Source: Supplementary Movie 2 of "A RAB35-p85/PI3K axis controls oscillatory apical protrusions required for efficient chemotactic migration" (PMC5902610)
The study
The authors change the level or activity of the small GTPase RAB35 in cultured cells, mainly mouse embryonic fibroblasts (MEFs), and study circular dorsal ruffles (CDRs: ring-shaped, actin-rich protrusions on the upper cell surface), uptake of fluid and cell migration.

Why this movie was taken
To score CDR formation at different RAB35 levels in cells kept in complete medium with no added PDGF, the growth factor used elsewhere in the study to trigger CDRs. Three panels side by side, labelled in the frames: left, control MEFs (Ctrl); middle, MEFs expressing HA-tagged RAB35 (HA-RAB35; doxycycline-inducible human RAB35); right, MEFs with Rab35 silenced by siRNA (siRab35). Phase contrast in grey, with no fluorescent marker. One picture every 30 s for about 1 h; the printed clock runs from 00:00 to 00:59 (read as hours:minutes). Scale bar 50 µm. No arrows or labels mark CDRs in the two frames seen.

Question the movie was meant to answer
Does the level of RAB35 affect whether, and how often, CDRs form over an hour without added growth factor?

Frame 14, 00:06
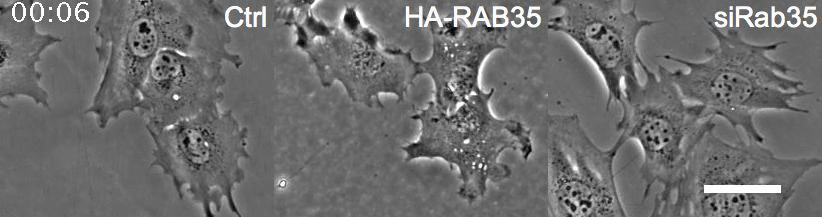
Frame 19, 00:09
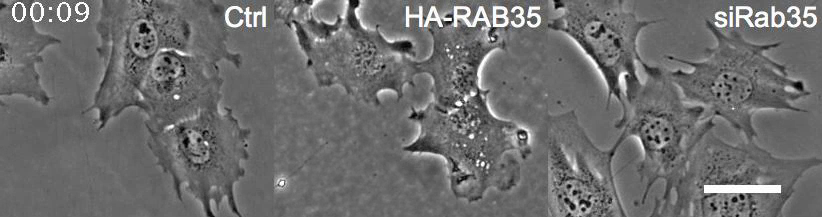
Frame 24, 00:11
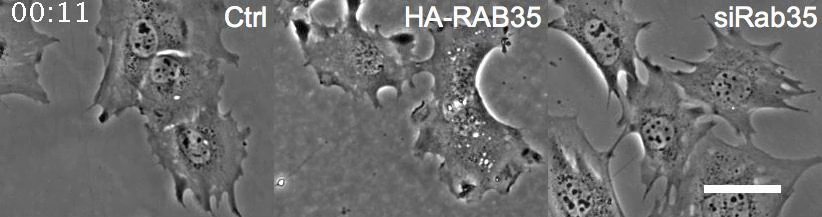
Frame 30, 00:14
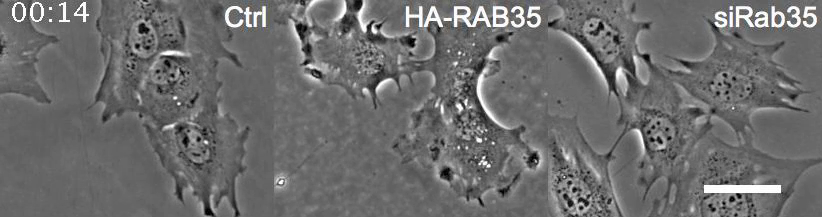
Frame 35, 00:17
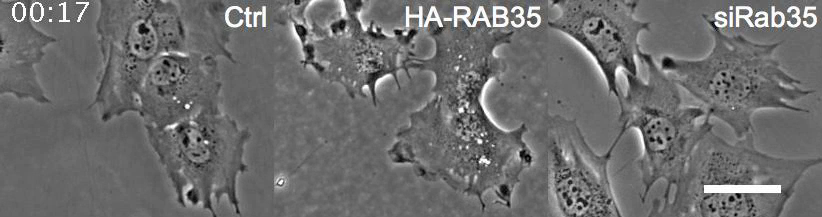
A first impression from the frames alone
Scattered phase-bright vesicles gather beside one nucleus and become fewer and larger. Seen: few bright vesicles at the start; many small ones across the lower cell by about 00:11-00:13; by 00:17-00:23 they cluster on one side of the nucleus, and the cluster later consists of fewer, larger, very bright bodies that stay to the end. Established: macropinosomes move inward and can fuse, and RAB35 acts in endosomal recycling. Inference: a cell that ruffles strongly may take up fluid faster than it can recycle or shrink the vesicles, so the load coarsens. Lipid droplets or lysosomes are real alternatives, and no vesicle was followed from a ruffle to the cluster.

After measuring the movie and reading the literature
Bright vesicles gather beside one nucleus
In one strongly ruffling fibroblast, bright vesicles that were already there when filming began moved closer to the nucleus and packed into a tight group, which looks like the ordinary inward travel of engulfed fluid droplets, although the movie cannot show what they are or that they fused.

What cannot be tested comes first. There is no fluid tracer, lipid stain or lysosome marker, and no vesicle could be followed from a closing ruffle into the cluster. What these bodies are, whether they fuse, and whether RAB35 or ruffling causes any of it is therefore open.

What is seen, in one cell, is gathering. Bright bodies scattered below the nucleus of the lower HA-RAB35 cell move inward: the cluster's distance from the nuclear centre falls steadily from 28 to 14.5 µm. Separate bodies touch by frames 30-40 and form a rosette by frames 53-60.

Other parts of the first description fail or weaken. The bodies did not appear around 00:11; they are there at frame 1, partly masked by the dark retracted edge, as expected if RAB35 was induced 16 h earlier. "Fewer" holds by eye, from about 8-10 to four large and two small, but the automatic peak count inside the cluster does not fall (5.1 to 6.9). "Larger" is uncertain: hand-measured widths rise from 1.8 to 2.3-2.7 µm and cluster bright area doubles, yet watershed sizing finds no net growth, one doublet was 2.8 µm from the start, and clipped pixels increase about fourteen-fold. One step at frames 113-114 resembles fusion but could be overlap.

The likeliest reading is macropinosomes on their usual journey. In PDGF-treated fibroblasts these are phase-bright, merge and move to the nucleus. The HA-RAB35 field has more such spots than control or silenced fields (10.0, 2.6, 1.7 per frame; one field each), and the paper measures more dextran uptake with RAB35. Against this, bright perinuclear bodies also occur in an induced RAB5-silenced cell and in uninduced cells, the former in a group the paper scores at almost no CDRs.

Neither of the two other cells I measured repeats the gathering: the Movie 15 induced cell thins, and the Movie 13 siRab5 cell shows no clear change, which withdraws my earlier by-eye impression of coarsening there. The idea that uptake outruns recycling is neither supported nor refuted.

The paper prints this pair of cells in Fig. 2c with the cluster visible and unmarked. It reports vesicles after CDR closure and dextran uptake, and in the passages read says nothing of vesicle fate. Overload coarsening is a known idea from Ras and Rac1 vacuolation. This remains a single-cell example of familiar behaviour.

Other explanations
1) Lipid droplets or other refractile bodies, about 17%. For: bright, round, persistent, present at frame 1, similar bodies in siRab5 and uninduced siPdgfrb cells. Against: large for fibroblast droplets (general knowledge); fewer in control and siRab35 panels. Not tested by stain.
2) Late endosomes or lysosomes unrelated to ruffling, about 13%. For: perinuclear, long-lived, seen in siRab5. Against: panel difference, one field each. Not tested.
3) Growth and coarsening mostly optical (stacking in thicker cytoplasm, focus, clipping), about 10% as the whole story and a probable contributor to 'larger'. For: clipped pixels up about 14-fold, falling patch sharpness, no growth by watershed, no fall in peak number. Against: it cannot produce the 28 to 14.5 µm approach; wider hand-measured profiles.
4) Uptake outrunning recycling so the load coarsens (first reader), about 5%, a stronger form of the best explanation. For: bright area in the cluster circle 42 to 89 px. Against: spot counts in the lower cell fall; Movie 15 induced cell thins. Recycling not tested.

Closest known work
Nearest: PMC4689489 (opened by keyword). Phase-contrast time-lapse of PDGF-stimulated fibroblasts: macropinosomes are phase-bright, form from ruffles, merge with neighbours (partly as unpublished observations) and move to the nucleus. Same: cell type, imaging, behaviour. Differs: PDGF, no RAB35. Left as new: only a one-cell example with raised RAB35, identity unproven.
PMC4329815 (opened by keyword): macropinosomes coalesce into large phase-lucent vacuoles when formation is overstimulated and recycling or lysosomal delivery fails (Ras, Rac1, low Arf6). Same: the overload idea. Differs: glioma cells, days, extreme vacuoles.
Not opened, abstracts only: PMC4179697, PMC514490, PMC8980073 (Rab control and fusion of macropinosomes), PMC11150555 (Rab35 and a pathogen vacuole). Six searches returned no paper on RAB35 level and macropinosome clustering or coarsening.

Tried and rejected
Watershed sizing: shows no net growth, and also splits clipped plateaus and counts gap halo; reported as evidence against growth, not as proof of none. Multi-scale blob count: falls from about 10 to 7, scale readout contaminated by halo. Cluster peak count: does not fall (5.1 to 6.9), against 'fewer'. My own by-eye claim that the Movie 13 siRab5 cell coarsens was not upheld by numbers and is withdrawn. Following vesicles from closing ruffles: none could be followed. Movie 8 too coarse, Movie 1 in DIC with PDGF.

